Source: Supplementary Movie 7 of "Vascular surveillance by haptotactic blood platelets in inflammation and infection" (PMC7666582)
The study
The authors examine how single blood platelets, which have no nucleus, change shape and move on adhesive surfaces and in inflamed or infected vessels, and what the actin-nucleating Arp2/3 complex does in this.

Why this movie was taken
It belongs to the in vitro infection experiments. Coverslips coated with monomeric fibrin were incubated with methicillin-resistant Staphylococcus aureus (MRSA, strain USA300) to make a biofilm, then activated platelets (human, by the methods' default) were added. Treatments in this experiment are CK666 (Arp2/3 inhibitor) and CK689 (inactive control). Bacteria were labelled with CFSE (green) and platelets with CD41 antibody (probably the magenta surface). The file opens with a title card and ends on a rendered 3D reconstruction with a 2 µm scale bar. Time-lapse movies in the paper were generally taken every 20 s, and platelets were fixed after about 45 min; whether both apply here, and the layout and treatment of each section, are not certain, so follow on-screen labels.

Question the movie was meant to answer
How do platelets interact with the bacteria, and does inhibiting Arp2/3 alter platelet shape or that interaction?

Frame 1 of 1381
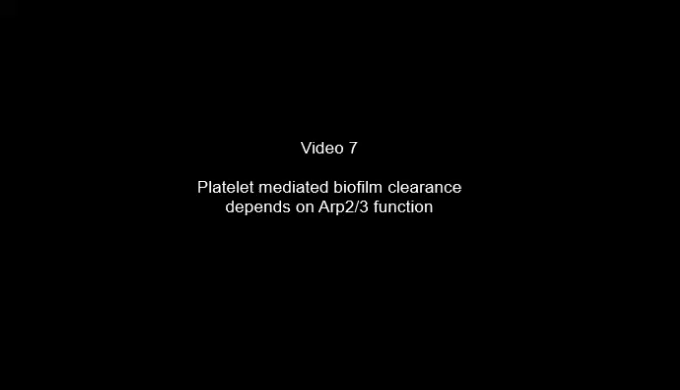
The system pairs human platelets with MRSA on a fibrin-coated coverslip. Platelets are small, anucleate cell fragments that bind fibrin through the integrin αIIbβ3, whose αIIb subunit is the CD41 used here to mark them. In other work, activated platelets use Arp2/3 to nucleate branched actin, which pushes out a flat lamellipodium, while myosin pulls on the adhesions behind it. Platelets that migrate this way can strip loosely held fibrin(ogen) and bound bacteria from the surface and collect them on their own body. *S. aureus*, followed here by CFSE, also binds fibrin(ogen) through its surface adhesins, so both partners probably share one substrate, and the fibrin may serve as the handle by which platelets pull bacteria in.

The experiment asks whether this gathering needs the branched-actin sheet. CK666 blocks Arp2/3, and CK689 is its inactive relative. If lamellipodia are needed, CK666 platelets should spread in an altered, perhaps spikier shape and leave more bacteria in place; if contractility and filopodia suffice, collection should continue.

No cells are visible yet: this is a title card stating the authors' conclusion that platelet-mediated biofilm clearance depends on Arp2/3. It says nothing about platelet shape or bacterial position, so that claim remains to be checked against the footage.

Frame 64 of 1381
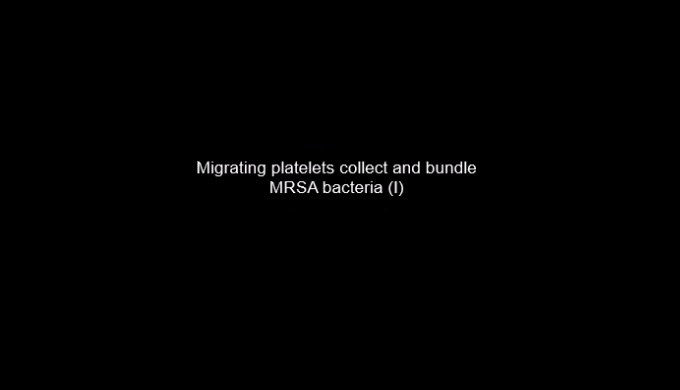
No platelets or bacteria are visible yet. A section label says that migrating platelets collect and bundle MRSA, the first of probably several examples, and names no inhibitor, so this section probably shows platelets with working Arp2/3, though that is not stated.

The label separates two actions. Collecting would mean that a platelet picks up bacteria along its path, and bundling that it packs them together on its body, probably by actomyosin pulling on αIIbβ3 bound to fibrin or to the bacteria. *S. aureus* has no flagella and does not swim, so a coccus that travels steadily with a platelet must be carried or pulled. Drift or growth could mimic this, but drift would also move bacteria far from any platelet, and growth would add cocci without clearing the surface. The strongest evidence would be a cleared track behind a platelet whose bacterial load increases.

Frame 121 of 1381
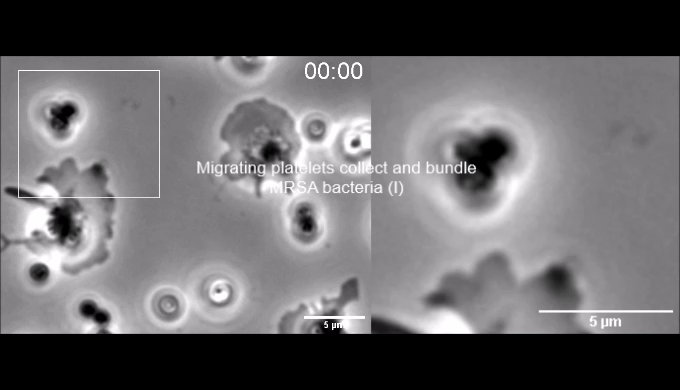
The platelets have already attached and spread as the clock starts at 00:00: those that can be recognised have flattened into thin, scalloped sheets several micrometres wide. These sheets look like lamellipodia, which supports the earlier guess that Arp2/3 is working here, though no treatment is named. The compact, bright-haloed bodies around them have neither sheet nor spikes, so they are probably cocci held at another focal height, although some could be platelets that have not yet spread. The platelet just below the boxed cluster has its sheet on one side and thick, dark processes on the other, suggesting front-rear polarity, but one time point cannot show migration.

The dark, roughly micrometre-sized spheres, single, paired or clumped, are probably *S. aureus* cocci. Contrast here is phase, without the CFSE signal, so dense platelet granules could look similar where clumps lie over a platelet's centre. The boxed three-lobed cluster may be cocci on a barely spread platelet. Because central clumps are present at time zero, some collection may predate recording; only later gains in cargo will count as collection seen here.

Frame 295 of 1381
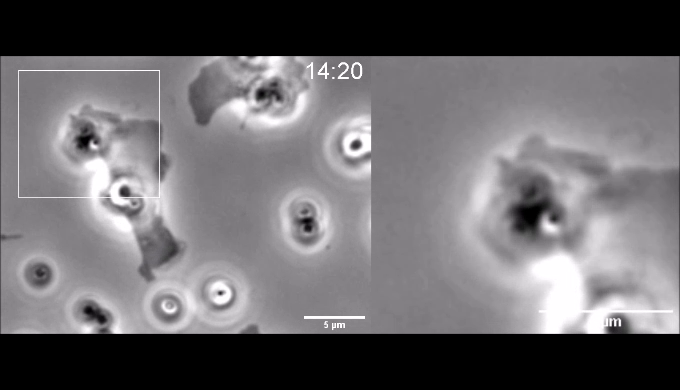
The platelet below the boxed cluster extends a lamellipodium to it, makes contact and appears to haul it in. The sheet touches by about 05:50, but the cluster holds still for roughly three more minutes; it then loses its three-lobed outline and moves about 2 µm toward the platelet's body by 14:20. That lag suggests that grip or pulling force has to build before the bacteria come free. Bodies that no platelet has touched stay put, so drift cannot explain this. Retrograde actin flow and myosin, coupled through αIIbβ3 to fibrin or the bacterial surface, probably supply the force.

This platelet's body also moves roughly 5 µm while a second sheet advances on its opposite side, so its polarity is split. The neighbouring platelet is a clearer migrant, and it collects on the way: its sheet reaches a single round body beside it, probably a coccus, within about three minutes, and between about 08:00 and 14:20 that body is drawn in and merges with the dark central cargo. The platelet meanwhile forms a broad fan, retracts trailing fibres and carries its load about 5 µm.

The thin skirt now around the cluster could be the collector's sheet wrapping it, or a platelet within the cluster spreading after contact. Phase contrast cannot separate these, or confirm that the cluster is all bacteria.

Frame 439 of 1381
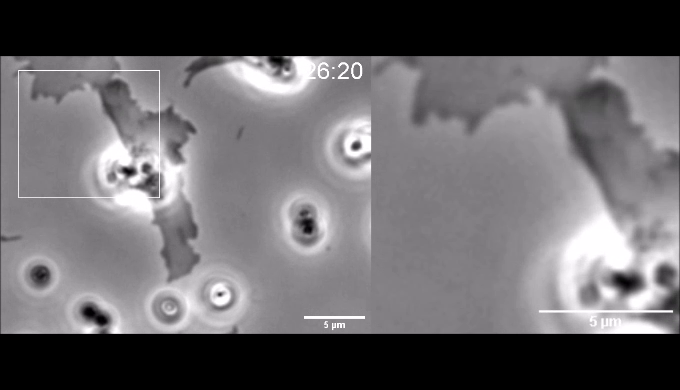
The platelet now carries the captured cluster inward and packs it against the dark bodies already over its centre. The cluster moves about 3 µm between 14:20 and 20:20, then slows as the two groups merge into one mound by 26:20. Meanwhile a lobe spreads beyond where the cluster sat, so cargo travels rearward while the edge extends. This opposition suggests coupling to retrograde actin flow, with myosin gathering it centrally. It also weakens the idea of a separate platelet spreading within the cluster, without excluding one.

A focus change at 18:20 resolves two smooth spheres in the cargo, matching those in unattached pairs nearby, which strengthens their identity as cocci. Those pairs stay put, again excluding drift.

The collector still has two opposed sheets, which probably balance traction and let it gather more than migrate. Its upper sheet meets another platelet's sheet. The neighbouring migrant moves out of view with its cargo, its visible fan narrowing to a trailing process.

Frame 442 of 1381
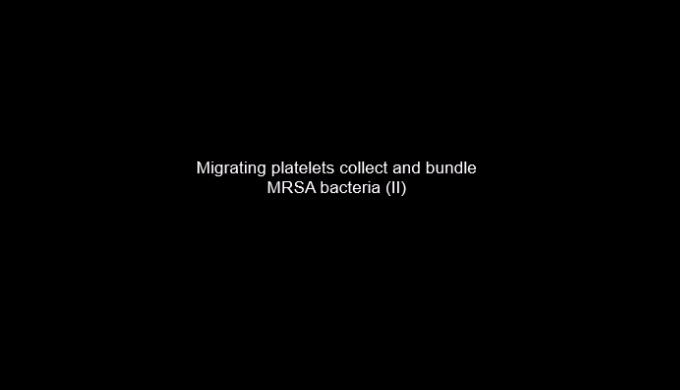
No platelets or bacteria are visible now. The first example has ended, and the label announces a second case of migrating platelets collecting and bundling MRSA. It again names no inhibitor, so these are probably also platelets with working Arp2/3.

In the first example, one platelet added a cluster to its central mound some minutes after its lamellipodium touched it, which supports collecting and bundling. That collector had opposed sheets and ended stretched between them, with the cargo in the middle, so it gathered by reaching and hauling more than by travelling. The neighbour that clearly migrated took in one presumed coccus beside its path and carried it with its earlier cargo, so a platelet can do both.

A second example is therefore most useful if it shows several platelets gaining bacteria, from known starting loads. If actin flow and myosin do the packing, as guessed, cocci should stay still until the leading sheet reaches them, then move rearward relative to the advancing edge.

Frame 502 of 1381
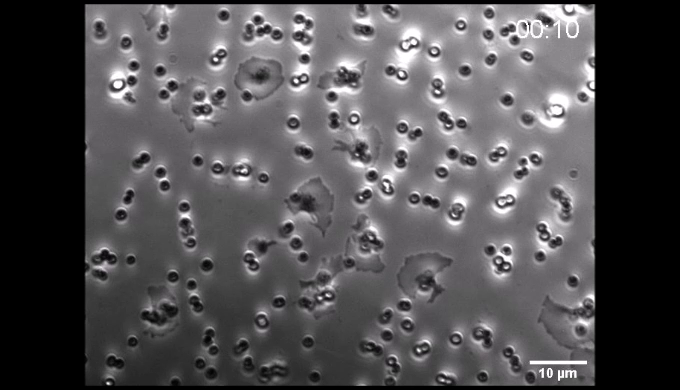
The second example opens at 00:10 with about ten platelets already spread among many bacteria, so adhesion and polarisation began before recording. One platelet below the field's centre forms a broad, curved sheet with dark bodies gathered at its narrow rear, the half-moon shape of a likely migrant. Another is nearly circular around a dark centre, as expected of a platelet spread evenly without a front. Broad sheets again suggest active Arp2/3, though no treatment is named.

Most presumed cocci sit as singles, pairs and small clumps on open substrate, including areas with no spread platelet nearby. Those areas provide a baseline for drift and growth. The spheres measure nearly 2 µm, large for *S. aureus*; phase fringes may inflate them, but some isolated or very bright ones could be unspread platelets. Several platelets already bear central clumps, so only later additions will count as collection.

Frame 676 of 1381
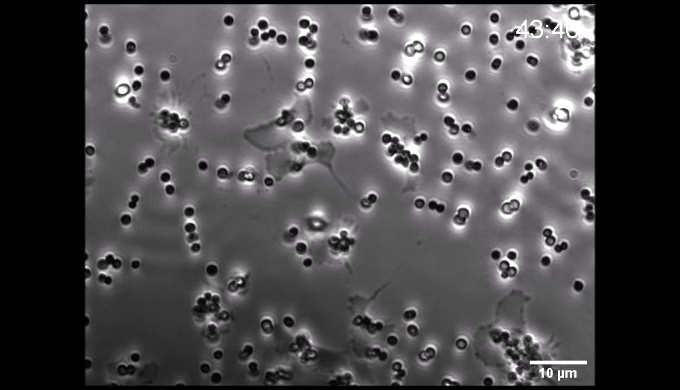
Several platelets now gather cocci, some while migrating far and others while barely edging forward. The initially round platelet draws in a coccus touching its edge by 14:20, then polarises into a broad crescent and carries it about 6–7 µm. The half-moon platelet travels about 12 µm by the end, drawing out a long tail. The largest clear gain needs less travel: a platelet to the right of the central one advances only about 3–4 µm, yet takes in about six neighbouring cocci between roughly 18 and 34 minutes, the last hauled about 3 µm after a small sheet reaches it. A platelet at the lower left gathers about four by 27 minutes, and one near the lower-right edge advances to its side while its few cocci become a large packed mound.

Myosin contraction and retrograde actin flow probably do the packing. Pulling is not uniform, though: the central platelet's sheet covers a pair around 21:50, but that pair barely shifts as the platelet's body moves toward it. Firm adhesion to the substrate may resist the pull.

Distant pairs and chains keep their positions and numbers, so neither drift nor growth explains the clumps. Some loaded platelets now show little sheet and radial spikes, perhaps retraction fibres left as they contract around the cargo.

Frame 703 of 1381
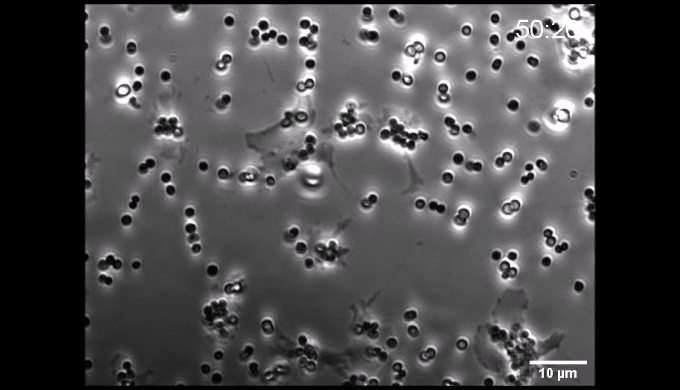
The loaded platelets now mostly repack and shift their bundles over short distances, with two clear new captures. At about 45:10 the crescent platelet pulls in, by about 1–1.5 µm, a coccus that had lain against its sheet for some 20 minutes, and the neighbouring pair that had resisted earlier also shifts 1–2 µm. A platelet near the lower edge takes one coccus into its clump between about 46:40 and 48:10. Such long contact before a sudden move suggests that a bacterial anchor finally gives way, or that grip builds slowly.

The platelet to the right of the central group gradually compacts its elongated, oblique bundle, then swings it about 2 µm between 48:10 and 49:40 until it meets the pair beside it. A tapering process remains on the opposite side, so myosin is probably contracting the rear while adhesions there still hold. The lower central platelet carries its cluster about 2–3 µm toward three neighbouring cocci, which do not move despite its approach.

Heavy cargo does not abolish spreading: the lower-right platelet keeps its broad sheet and extends another lobe where thin spikes stood, so its spiky edge was not a terminal state. A defocused body drifts above the layer, while distant attached cocci stay put, making bulk flow an unlikely cause of bundle movement.

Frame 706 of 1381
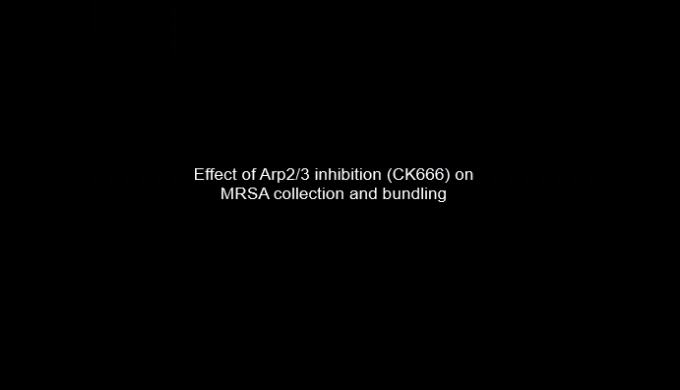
No platelets or bacteria are visible now: the second example has ended, and the label introduces Arp2/3 inhibition with CK666. That makes it more likely that the earlier platelets had working Arp2/3, although whether they received CK689 or no drug remains unstated.

CK666 holds Arp2/3 in its inactive form, so it should stop new branched actin while leaving formin-built filaments, myosin and αIIbβ3 largely intact. The section can therefore help separate reaching from hauling. If the sheet mainly supplies reach and migration, treated platelets should stay in place and gather only cocci touching their body or spikes. If packing also needs the sheet's retrograde flow, even touching cocci should stay scattered.

Spikes alone will not prove a drug effect, because some loaded platelets in the second example also lost most of their sheet. The fairer test is whether broad sheets ever form, and whether bundles grow from a comparable starting load and bacterial density.

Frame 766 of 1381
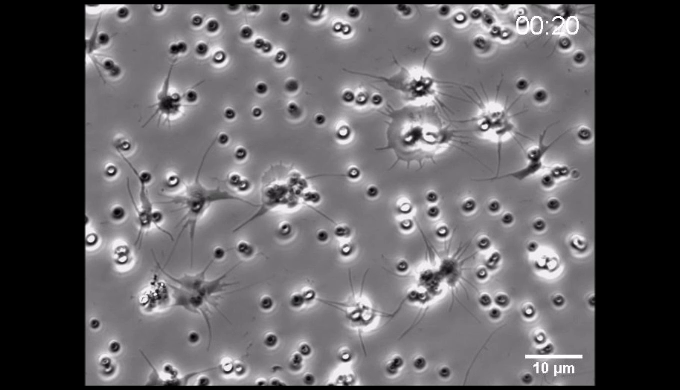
Most platelets at the start of the CK666 section are small, angular bodies with long, thin spikes, some reaching about 10 µm, instead of the fans and half-moons of the earlier examples. This fits loss of Arp2/3-driven branched actin: straight bundles, probably built by formins, can still push out filopodia, while membrane spans the gaps only as narrow webs. Some spikes may instead be retraction fibres, since one time point cannot show growth.

The block looks incomplete or recent: one platelet in the upper centre keeps a rounded, scalloped sheet fringed with short spikes, and another has a partial skirt beside its clump.

Several platelets already carry clumps of presumed cocci, gathered before recording or even before the drug, so these do not show collection under CK666. Several spikes reach toward or touch isolated cocci, including one from the clump-bearing platelet left of centre. These contacts now test whether filopodia alone can haul cocci inward, with the many untouched cocci as the baseline.

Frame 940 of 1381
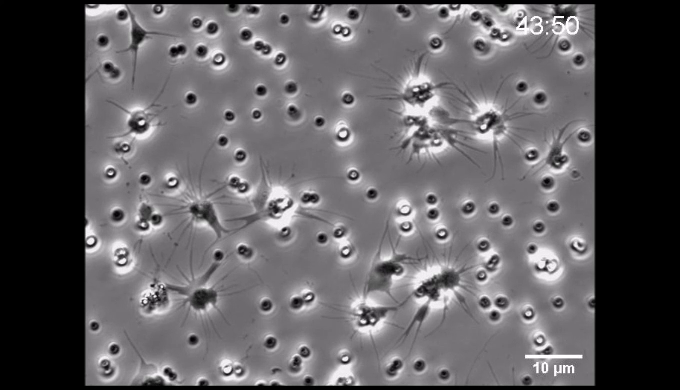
CK666-treated platelets can still pull in cocci, but they do so locally and inconsistently. Two of the row of three cocci beside the upper pair of platelets end in the lower platelet's clump. The nearest arrives by about 16 minutes; the next is drawn along a thick process of the upper platelet, then passes to the lower one by about 23 minutes, some 7 µm from its start. On the right, a platelet that has backed away from one coccus pulls a doublet about 2 µm onto its body between about 27 and 37 minutes. Contractile processes and αIIbβ3 grip therefore probably suffice for short-range hauling. Contact alone does not: cocci touched by long spikes of the clump-bearing platelet left of centre stay in place.

The scalloped platelet's rim breaks into spikes by about five minutes. That favours a block still taking hold, although contraction around cargo could contribute. Two platelets then settle from suspension, one near the lower cluster at 25:50 and one near the upper-left corner at 28:00. The second extends a spike to nearly 10 µm within two minutes while its body stays still, so that spike is a protruded filopodium, not a retraction fibre. Neither forms a fan in the next 15 minutes; in another movie of this study, an untreated platelet goes from filopodia to a lamellipodium within six.

Movement is limited, not abolished: the loaded platelet toward the upper left shifts about 6 µm, leaving a neighbouring coccus behind. Most open-substrate cocci remain uncollected.

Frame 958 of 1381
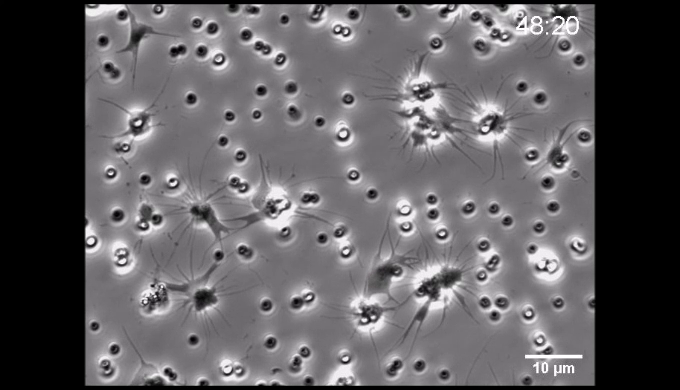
The CK666-treated platelets are now nearly stationary: over four and a half minutes they adjust existing bundles but capture no clear new coccus. The loaded upper platelets and the elongated clump-bearing platelet below make only small shifts in cargo and edge, so contractile activity probably persists without producing translocation. Spikes from the elongated clump extend toward the neighbouring cocci, yet those bacteria hold position, again suggesting that reach without firm grip or enough force is not collection.

The newcomer near the upper-left corner flattens slightly, its dark narrow body becoming a paler angular web between the same spikes, and the newcomer beside the lower cluster keeps its concave web. Some membrane spreading therefore remains possible, but no broad fan forms about 20 minutes after landing. Most long spikes keep their length and direction, as anchored filopodia or retraction fibres would. The short interval limits the comparison: over a slightly longer stretch at this stage, platelets in the second example made only two clear captures.

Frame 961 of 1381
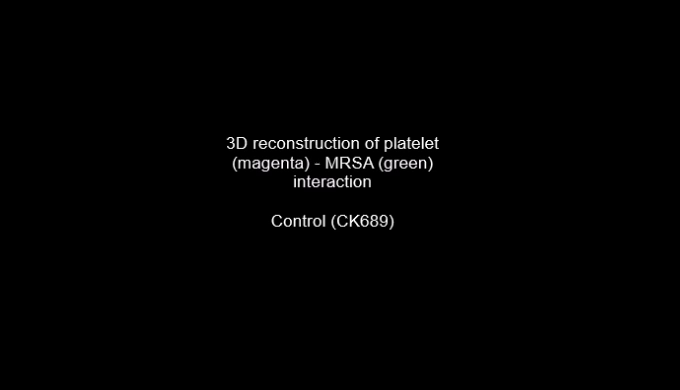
No platelets or bacteria are visible now: the CK666 time-lapse has ended, and the label introduces a 3D reconstruction of platelets and MRSA under CK689, the inactive control. These platelets should therefore keep working Arp2/3 and be able to form branched-actin sheets, as those in the first two examples probably did.

The reconstruction can address what phase contrast left open. CD41 should outline the platelet surface and CFSE should mark the bacteria, so cargo can be told from platelet granules and the nearly 2 µm spheres compared with labelled cocci. Depth should show whether the bundle sits on top of the platelet, in surface folds, beneath it or enclosed by membrane. Bacteria stacked above a thin sheet would fit the rearward, inward transport seen earlier.

These platelets were probably fixed, so the reconstruction can show where the cargo ended up, but not how it got there. One platelet also cannot establish a typical response.

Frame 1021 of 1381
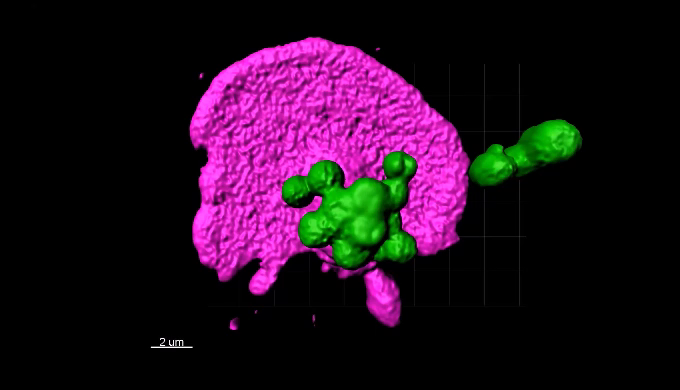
With the inactive control drug, this platelet keeps the shape expected of a migrant with working Arp2/3. It has one broad, convex sheet about 13 µm across and an indented opposite margin with short processes, probably retraction fibres or a tail. CFSE-labelled MRSA form a bundle of about ten visible lobes at the indented rear, while the sheet ahead is bare. This supports the view that the dark central mounds seen earlier were largely bacteria, gathered by rearward transport and myosin contraction. The lobes measure about 1.5 µm, so the large spheres in phase contrast can plausibly be cocci, though surface rendering also inflates size.

CD41 does not cover the bundle from this viewpoint, which argues against complete engulfment. Whether the cocci lie above or below the sheet needs a side view. A second group lies at the platelet's lateral edge, near or touching it but unbundled. The shape suggests migration, but a still reconstruction cannot show it.

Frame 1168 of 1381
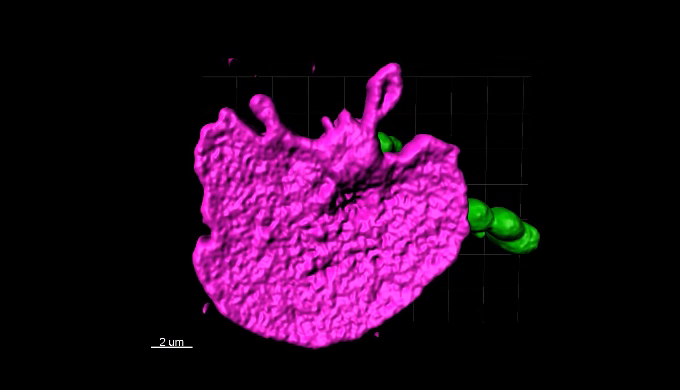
The CK689 platelet carries its MRSA bundle on its upper (dorsal) surface, at the rear. As the fixed reconstruction is turned, the side view shows the CFSE-labelled cocci heaped nearly 3 µm above the sheet. From below, CD41 forms an almost unbroken face that hides the bundle except where it shows past the indented rear margin. The cocci therefore do not lie mainly between platelet and fibrin, which fits their being lifted onto the sheet and carried rearward, probably by actin flow and myosin.

At the rear, CD41-positive membrane rises in ridges against the base of the heap but leaves its top exposed. The cocci are cradled, perhaps in contracted surface folds, rather than fully engulfed. Axial blur stretches both labels vertically, so the sheet's apparent thickness is exaggerated and small pockets of enclosure cannot be excluded.

The lateral cocci sit lower, beside the platelet's edge, as expected of uncollected bacteria. Only the viewpoint changes here, so the direction of transport remains inferred.

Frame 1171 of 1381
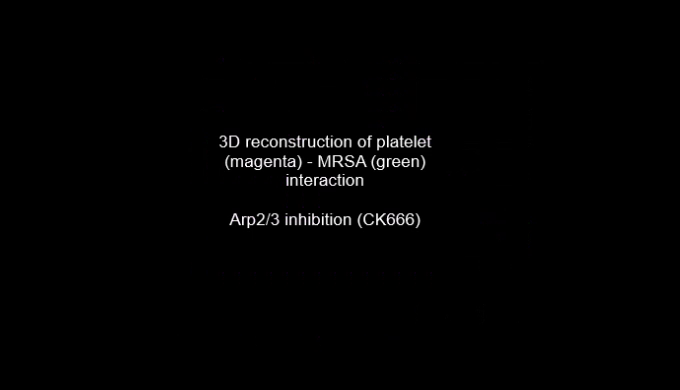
No platelets or bacteria are visible now: the CK689 reconstruction has ended, and the label introduces its counterpart under CK666. The card also confirms which rendered surface is platelet and which is MRSA, settling the assignment that was only probable before.

The CK689 platelet gave a reference: one broad sheet, with cocci heaped on its dorsal surface at the rear. If that arrangement needs branched actin, a CK666 platelet should lack the sheet, show spikes with narrow webs as in the phase-contrast section, and leave cocci beside its body or along its spikes. A compact dorsal heap on a spiky platelet would instead mean that myosin and filopodia can pack touching cocci without a lamellipodium, which the few cocci pulled in under CK666 make plausible.

A smaller load would be harder to interpret, since one fixed platelet reveals neither its starting contacts nor the local bacterial density.

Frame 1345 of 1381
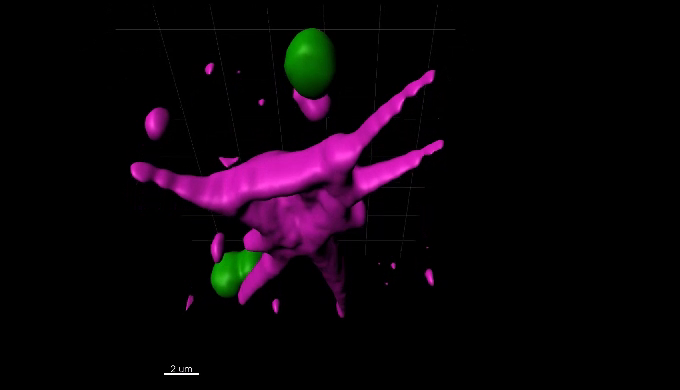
Under CK666, this platelet has no branched-actin sheet. Its body, about 6 µm wide, tapers into five main spikes, the longest at least 6 µm in these tilted views, with narrow webs at their bases. This matches the phase-contrast section: formin-built filaments probably still support filopodia, though some spikes could be retraction fibres.

No CFSE-labelled cocci lie on top of its body, and the view from below shows a rough CD41 face with no bundle under it. A pair sits at one spike's tip, apparently over or against it, while a single coccus lies about 4 µm from the body. The pair again suggests contact without effective hauling, unlike the CK689 platelet's dorsal heap.

Small CD41 patches surround the platelet, one beneath the single coccus. They may be membrane left by retracted processes or vesicles, or antibody background, so they do not prove earlier contact. Only the viewpoint changes, and with three cocci nearby rather than a dozen or so, supply may explain part of the difference.

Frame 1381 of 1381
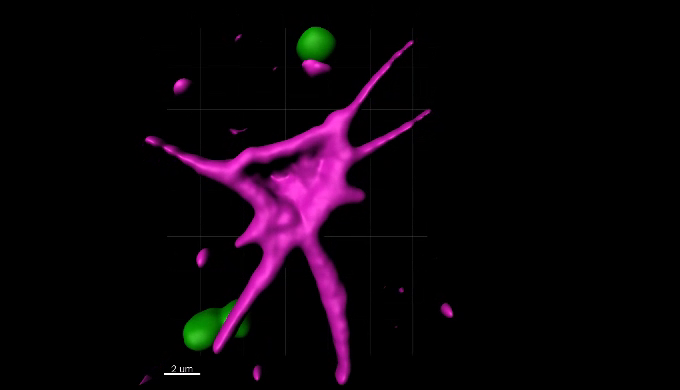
The fixed CK666 platelet stands as a starfish of tapered spikes with concave webs between them, the shape expected when formin-type filament bundles and myosin tension act without a branched-actin sheet. Seen nearly face-on from below, its longest spike measures about 8 µm. A deep recess lies just inside one margin. The body may arch there between peripheral adhesions, though poor CD41 antibody access beneath the platelet could also leave a gap.

The spike crosses in front of the paired cocci, which places them on its dorsal side, gripped or merely touching; they remain at its far end, and the single coccus is separate.

Only the viewpoint changes. Across the movie, CK666 goes with lost sheets, limited travel and sparse, mostly short-range collection. That supports Arp2/3 as important for reach and clearance, but at least four collected cocci show that hauling is not abolished, and clearance was never quantified.

